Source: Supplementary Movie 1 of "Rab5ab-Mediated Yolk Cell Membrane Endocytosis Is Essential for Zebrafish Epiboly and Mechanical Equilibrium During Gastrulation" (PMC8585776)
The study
The authors follow plasma membrane turnover in zebrafish embryos during epiboly, when the enveloping layer (EVL, the superficial cell sheet) and the blastoderm spread over the large yolk cell, and test what membrane trafficking in the yolk cell does in this process. The E-YSL is the external yolk syncytial layer, the part of the yolk cell surface ahead of the EVL margin.

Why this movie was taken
It is part of the basic description of a wild-type embryo. The embryo was soaked for 5 min at sphere stage in lectin-TRITC (Helix pomatia), which binds glycoproteins and glycolipids on the cell surface, then rinsed and imaged. Single panel, shown in grey: brightness is lectin signal. Confocal 20 µm stacks, shown as maximum projections. The caption mentions a red arrow marking the E-YSL; it is not visible in the first or last frame. The printed clock runs from 00:20 to 01:24, probably h:min. The paper states one stack every 4 min, but the frame count suggests about 2 min per frame, so the interval is unsure. The bar is unlabelled; the paper gives 25 µm for stills from this movie.

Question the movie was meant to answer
What happens to the labelled surface membrane over time, and where?

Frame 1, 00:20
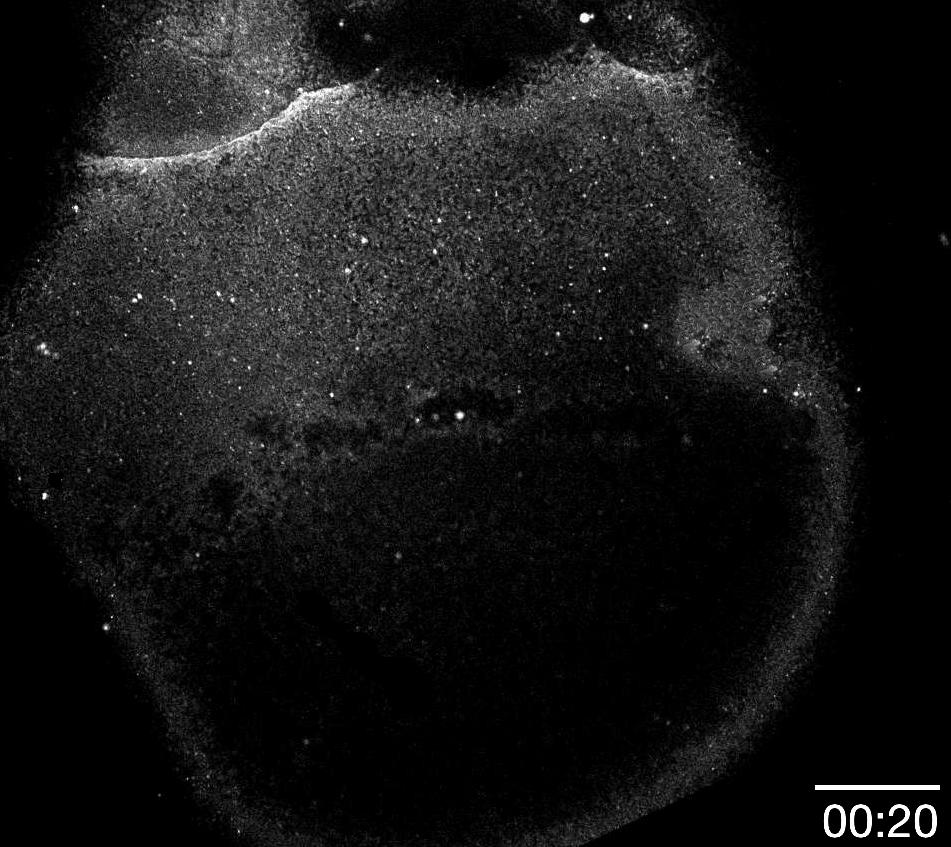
The yolk cell of the zebrafish embryo is one giant cell, with the blastoderm sitting on its animal side and the EVL as the blastoderm's outermost sheet. The EVL margin is attached to the yolk cell surface. Just ahead of it lies the E-YSL, with the thin yolk cytoplasmic layer beyond. Earlier work shows that actomyosin in the E-YSL helps pull the EVL toward the vegetal pole, so the exposed yolk surface must shrink as the sheet advances. That membrane could be folded, compressed or internalised by endocytosis. The lectin pulse, given from outside, tags glycoconjugates already at the surface, so the movie can follow where this older membrane goes.

At this first time point the label still appears to be mostly at the surface. The exposed yolk membrane carries a fine, fairly even grain of lectin from the margin well toward the vegetal side, with scattered brighter puncta that could be early endocytic vesicles or lectin aggregates. The strongest signal traces the blastoderm–yolk border, suggesting that membrane is already folded or concentrated there, though glycan-rich junctions or trapped lectin could also explain it. The dark vegetal centre inside a labelled rim probably lies outside the imaged stack, so it need not lack lectin.

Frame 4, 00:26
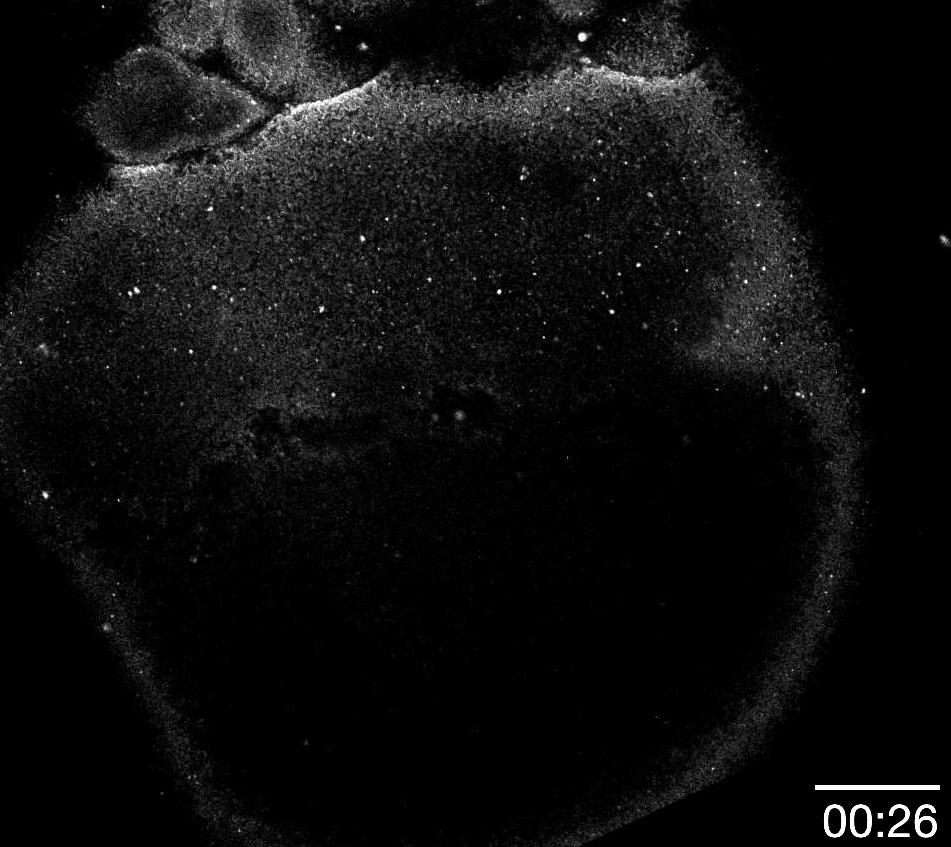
The marginal blastoderm cells change shape while the yolk surface stays largely in place. Until 00:24 the large marginal cell lies broadly against the yolk. By 00:26 it is more compact and tapered, and dark gaps separate it from the yolk and its neighbours. Rounding before division is plausible, since blastoderm cells still divide at these stages, but no division is visible, and a small focus shift could also expose such gaps. The border shows no sustained vegetal advance.

Much of the strong lectin border stays on the yolk side of the gap, while the cell's own outline is faint. This favours concentrated or folded yolk membrane over junctional glycans alone, although the border weakens where the gap opens, so overlap with the cell probably contributed.

The finely labelled yolk membrane loses about half its signal within 6 min, to a similar degree at every distance beyond the margin, while a grainy belt beside the margin loses only about a third and so stands out. The labelled rim on one side of the yolk fades by only about a tenth in the same minutes, so uniform bleaching cannot be the whole cause. A depth change is likelier than uptake over the whole surface, because in the study's photobleaching movie the membrane ahead of the E-YSL is not taken in. Several puncta persist in place, with no clear flow toward the margin.

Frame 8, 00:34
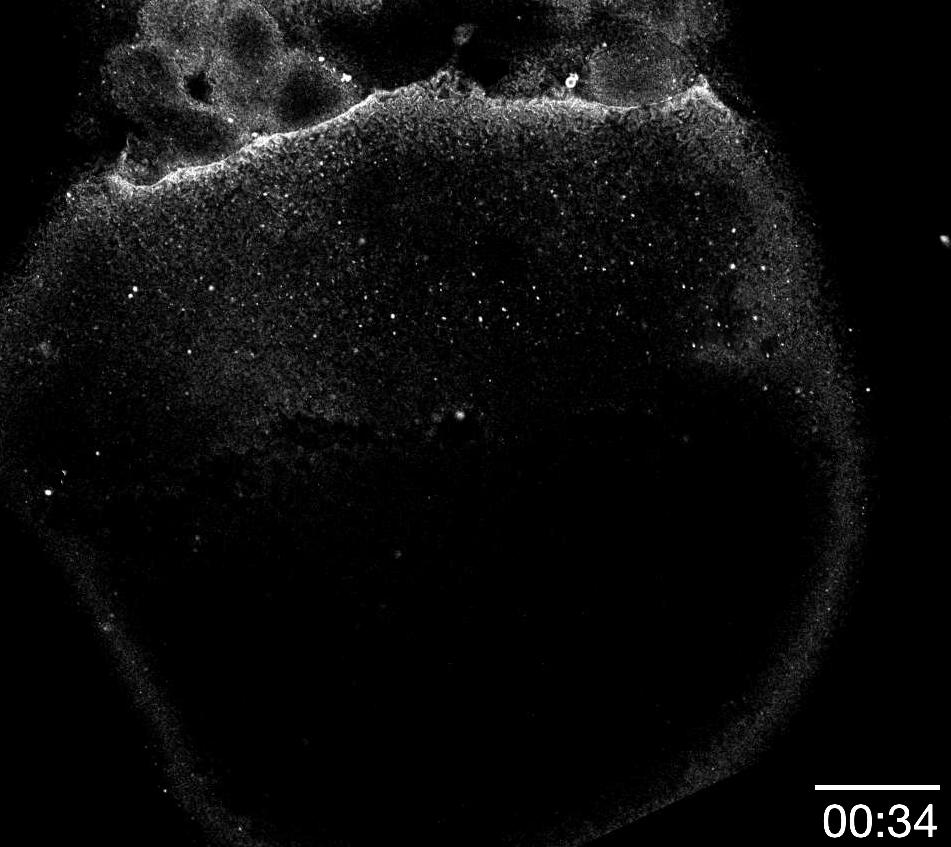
The large marginal cell now appears to divide. Its outer side indents at 00:28, and by 00:30 two rounded lobes occupy its place, the lower one still joined to the tapered end of the cell. This supports the earlier suggestion of mitotic rounding, though chromosomes are unlabelled. By 00:34 the lower presumed daughter spreads against the yolk and the gap largely closes, while the upper one stays rounded above it.

The yolk membrane is reorganising most at the margin. The lectin border becomes stronger and more continuous, and the adjoining E-YSL changes from fine grain to short, coarse ridges. This probably reflects membrane wrinkling as the cortex contracts, although renewed cell contact may brighten the border. The border also shifts slightly vegetally while some yolk puncta stay put, hinting at early EVL advance.

Farther out, the fine surface label keeps dimming, and the small puncta stand out more clearly without becoming clearly more numerous. Only close to the margin does the number of puncta and grains rise, by roughly a quarter to a third. Uptake beside the margin therefore gains some support, but broad uptake over the yolk does not, and lectin clustering at the surface or a depth change remains possible.

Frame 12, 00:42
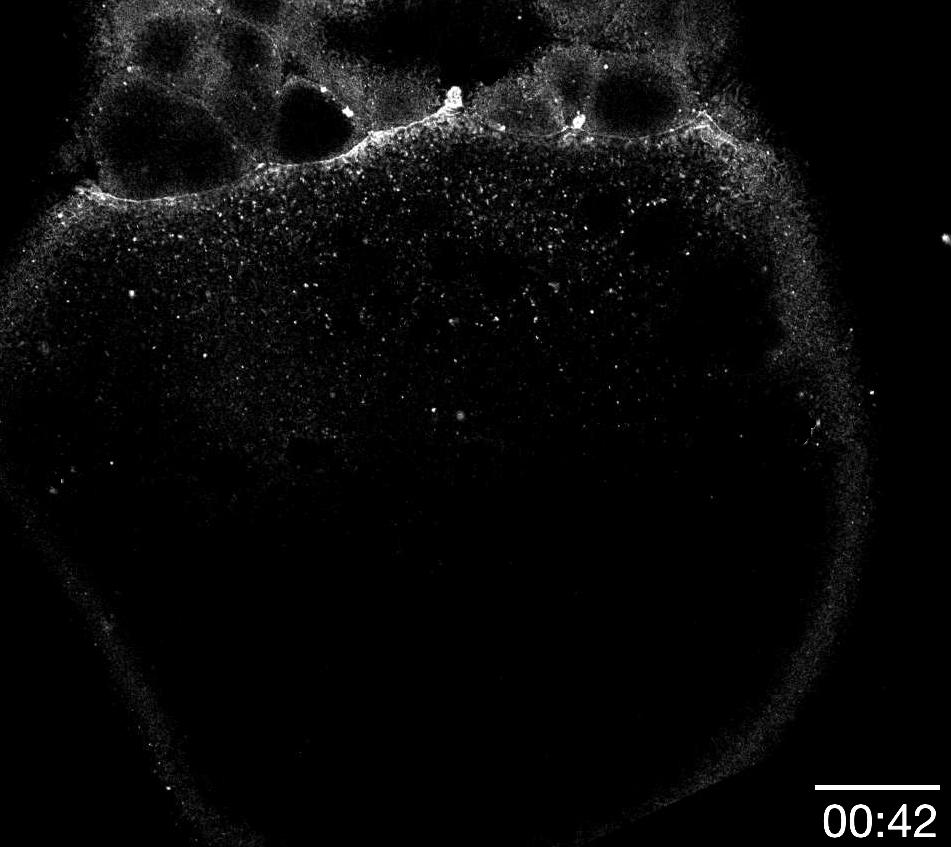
The yolk cell now appears to internalise labelled surface membrane most actively in the E-YSL. The short ridges beside the margin persist to about 00:38, then give way to crowded, discrete puncta by 00:42, while the fine surface grain fades. This pattern favours folded membrane pinching off as endocytic vesicles over bleaching alone, and it fits the macropinocytosis known from the zebrafish E-YSL (PMC12912265). The wider scatter of puncta does not increase. It surrounds rounded dark gaps, about a third of a scale bar across, that appear between 00:36 and 00:42 well ahead of the margin. These are probably yolk syncytial nuclei, so the E-YSL may already be broad and include much of the scatter. No stream of puncta toward the margin is evident, so local formation is the simpler reading, though surface clustering remains possible.

The border advances by about a quarter of a scale bar toward the vegetal side, faster than before, while the yolk's outline is not displaced vegetally, strengthening the case for early epiboly. The border also thins and curves beneath the marginal cells, suggesting they press on the yolk as its concentrated label is cleared. Brighter tufts remain where cells meet, perhaps folded membrane or trapped lectin.

Broader, darker cell profiles replace several smaller ones. The stack may now cut through different cells, making the earlier division less certain.

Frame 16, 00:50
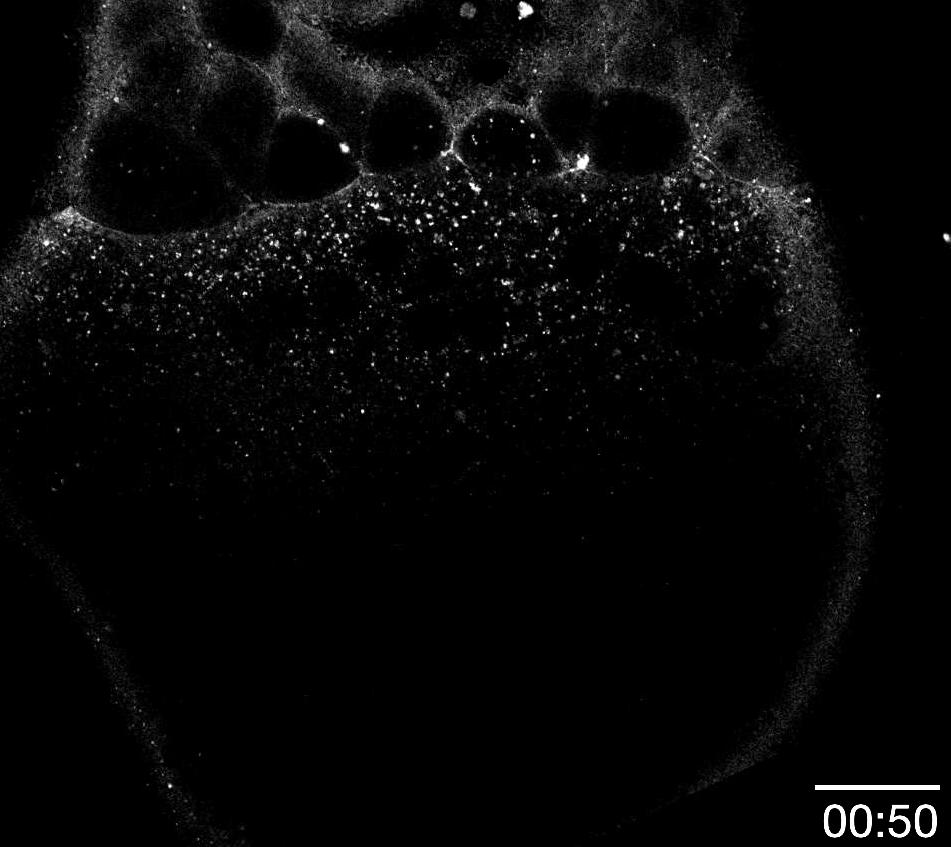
The E-YSL now seems to be maturing its internalised membrane into larger endosomes. From 00:44 its puncta are brighter, coarser and more separate than at 00:42, and the fine grain between them clears. A few look ring-like by 00:50, as expected if lectin lines vesicle membranes. Fusion of small endosomes probably drives this, though clustering or continued uptake could contribute. Bleaching cannot explain brighter puncta. They also skirt several rounded dark areas, each about a third of a scale bar across and lying up to more than a bar ahead of the margin, probably yolk syncytial nuclei, perhaps yolk granules. This favours a location in the cytoplasm over surface aggregates and suggests that the E-YSL is broad at this time. By 00:48–00:50 these areas shift vegetally along with the margin, so cytoplasm is probably being carried too.

The largest puncta stay concentrated beside the EVL margin, while label farther vegetally remains sparse and small. The margin advances by about a third of a scale bar while the yolk's outline is not displaced vegetally, so epiboly, rather than whole-embryo drift, is the better reading. The lectin border thins as its label is apparently cleared, and the tuft between two marginal cells narrows into a junction-like fork. About a dozen puncta lie within one rounding marginal cell and few in its neighbours, suggesting modest uptake there, although projection overlap is possible.

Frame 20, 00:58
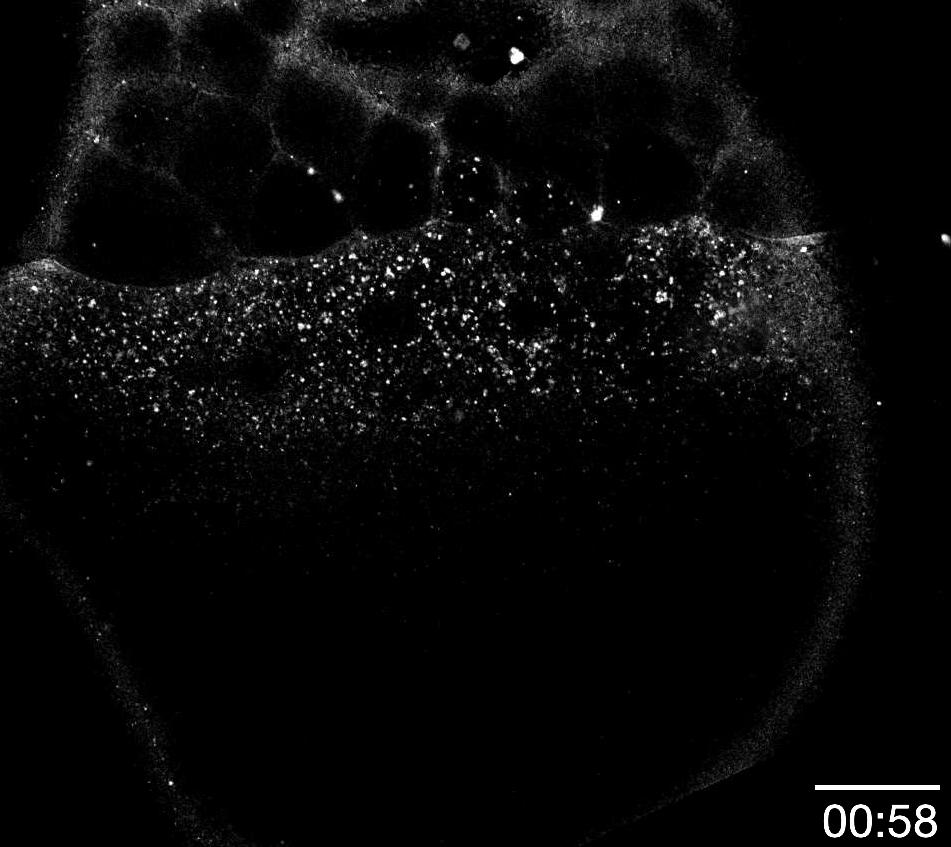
The EVL margin now advances clearly, by almost half a scale bar and faster than before: marginal cells and landmarks deeper in the blastoderm move vegetally together, while the yolk's outline is not displaced vegetally. Ahead of it, the E-YSL packs its lectin-filled endosomes into a denser and deeper belt. Puncta fill in toward the belt's vegetal side and its edge sharpens by 00:56, against yolk that already carried few. Local endocytosis, fusion and transport with the cytoplasm could all contribute: rounded dark areas among the endosomes, probably nuclei, travel vegetally at nearly the pace of the margin, and no stream toward the margin is visible. Hazy label returning on one flank could be folded surface membrane or a shift in depth.

One marginal cell very probably divides. By 00:52 two small, sharply outlined round cells occupy the place of a rounded cell that held about a dozen puncta, and by 00:58 they have flattened back against the yolk. Both contain puncta, suggesting they inherited endosomes. This makes the similar 00:30 division more credible. The yolk border brightened beneath the rounded pair, then faded as they spread, so its earlier thinning partly reflected cell contact rather than clearance alone.

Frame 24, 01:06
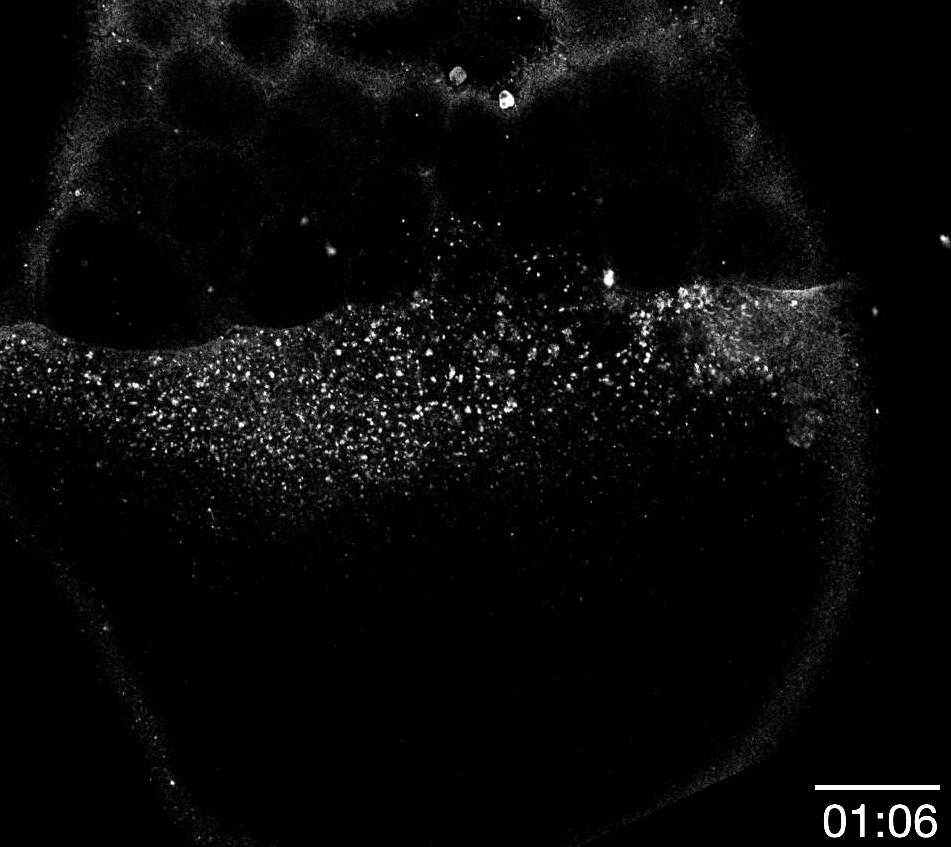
The EVL margin and the E-YSL now move vegetally together at a steady pace. Marginal cells advance a little over half a scale bar, while the yolk's outline stays in place. In the central sector the endosome belt's vegetal edge shifts by a similar distance and the belt keeps most of its width. Toward both sides the edge moves only about a third to a half as far as the margin, so the belt there narrows by roughly a fifth to a quarter. The E-YSL is therefore probably starting to shorten along the animal–vegetal axis, unevenly around the yolk. A rounded dark gap among the endosomes also travels with the margin, suggesting that E-YSL cytoplasm is carried along, though the zone of uptake could shift vegetally too.

Within the belt, larger endosomes persist toward the margin, while fine puncta and haze thicken toward its vegetal side by 01:06. This gradient suggests new uptake ahead of older, fused endosomes, although focus could contribute. Farther ahead on one flank, a lobed labelled patch grows in place, perhaps locally folded yolk membrane.

Blastoderm outlines fade, probably from bleaching or depth change, but the puncta within the recent daughters stay grouped and move with them.

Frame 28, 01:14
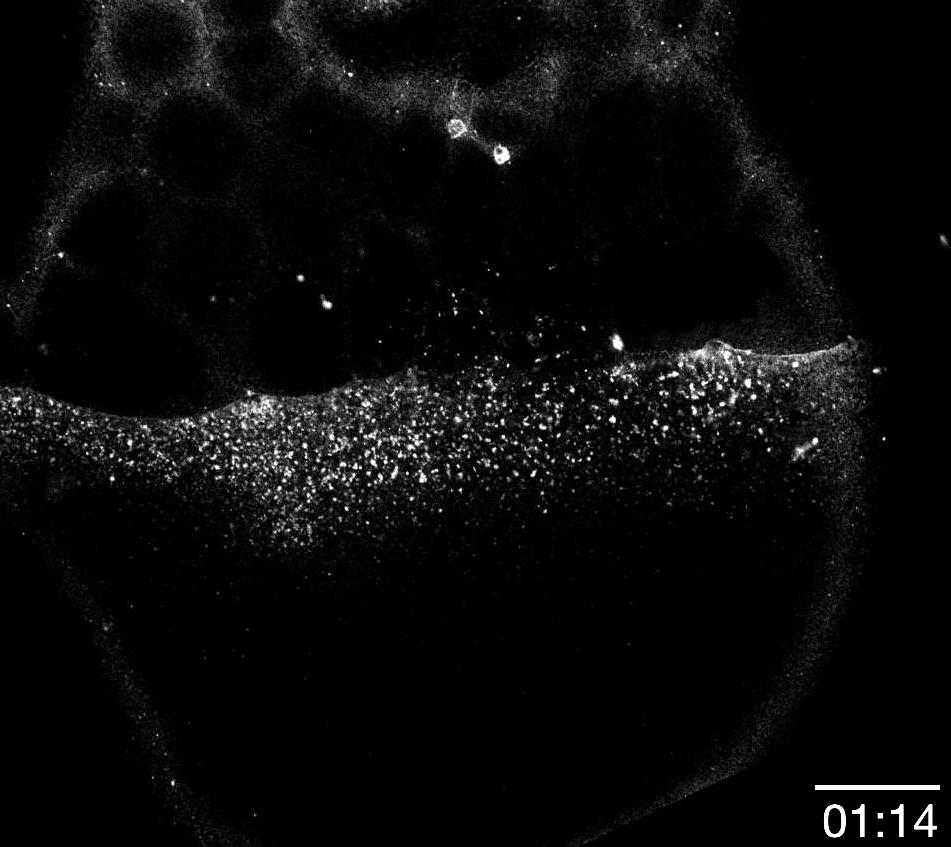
The E-YSL now concentrates its endosomes into a tighter belt as the EVL margin advances at a steady pace, again about half a scale bar while the yolk's outline stays in place. The narrowing now includes the central sector as well as the sides: the belt's vegetal edge advances less than the margin everywhere measured, and the belt loses between a sixth and a little over a third of its width. A contracting E-YSL cortex would fit, though its actomyosin is not labelled, and uptake ending at the belt's vegetal edge could also contribute.

On the flank that lagged, hazy label gathers into curved ridges at the margin by 01:10–01:12, and by 01:14 much of it has given way to discrete puncta. This sequence again suggests wrinkled membrane being internalised locally, although depth may contribute. The lobed patch ahead condenses into a short streak while the margin closes on it, consistent with a collapsing fold.

The rounded dark gap among the endosomes travels with the margin, then largely fills by 01:14, so cytoplasm probably remixes or the gap leaves the imaged depth.

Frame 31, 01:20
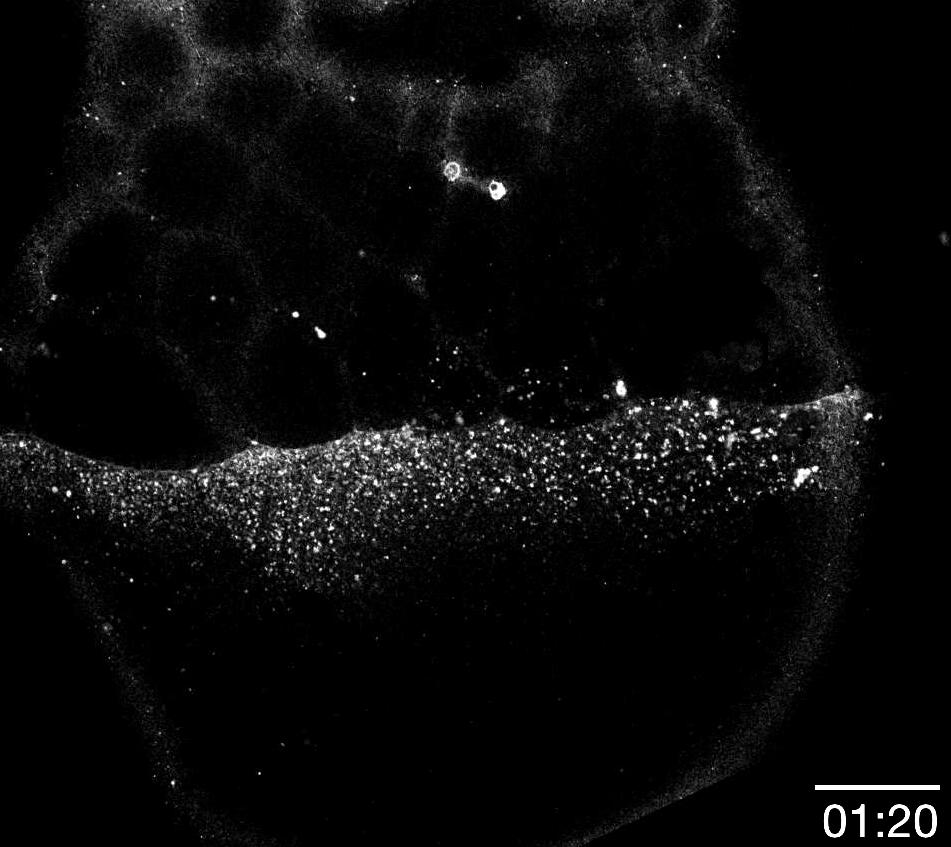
The contracting E-YSL now appears to compress along the animal–vegetal axis while the EVL margin keeps its pace. The margin advances about 40% of a scale bar as the yolk's outline stays nearly in place. The endosome belt's vegetal edge follows, but over much of the yolk it moves somewhat less, so the belt narrows. On one flank, the streak ahead of the margin condenses by 01:16 into a compact clump, then travels vegetally only about half as far as the margin. Such lag would compress the intervening cytoplasm, though this one clump may be a lectin aggregate or clustered endosomes rather than the collapsing fold I suggested.

On that flank the remaining membrane crest disappears as discrete puncta persist, consistent with continued local uptake.

Puncta close to the margin move with it, while landmarks farther into the blastoderm advance only about two-thirds as far. The distance between the margin and a bright pair of puncta on a marginal cell's animal side grows, so the marginal EVL is probably stretching along the animal–vegetal axis, although sliding over slower deep cells cannot be separated in a projection. One spot does not move at all, but it lies near a spot already fixed there when this region was bare yolk, so it is probably not in a blastoderm cell.

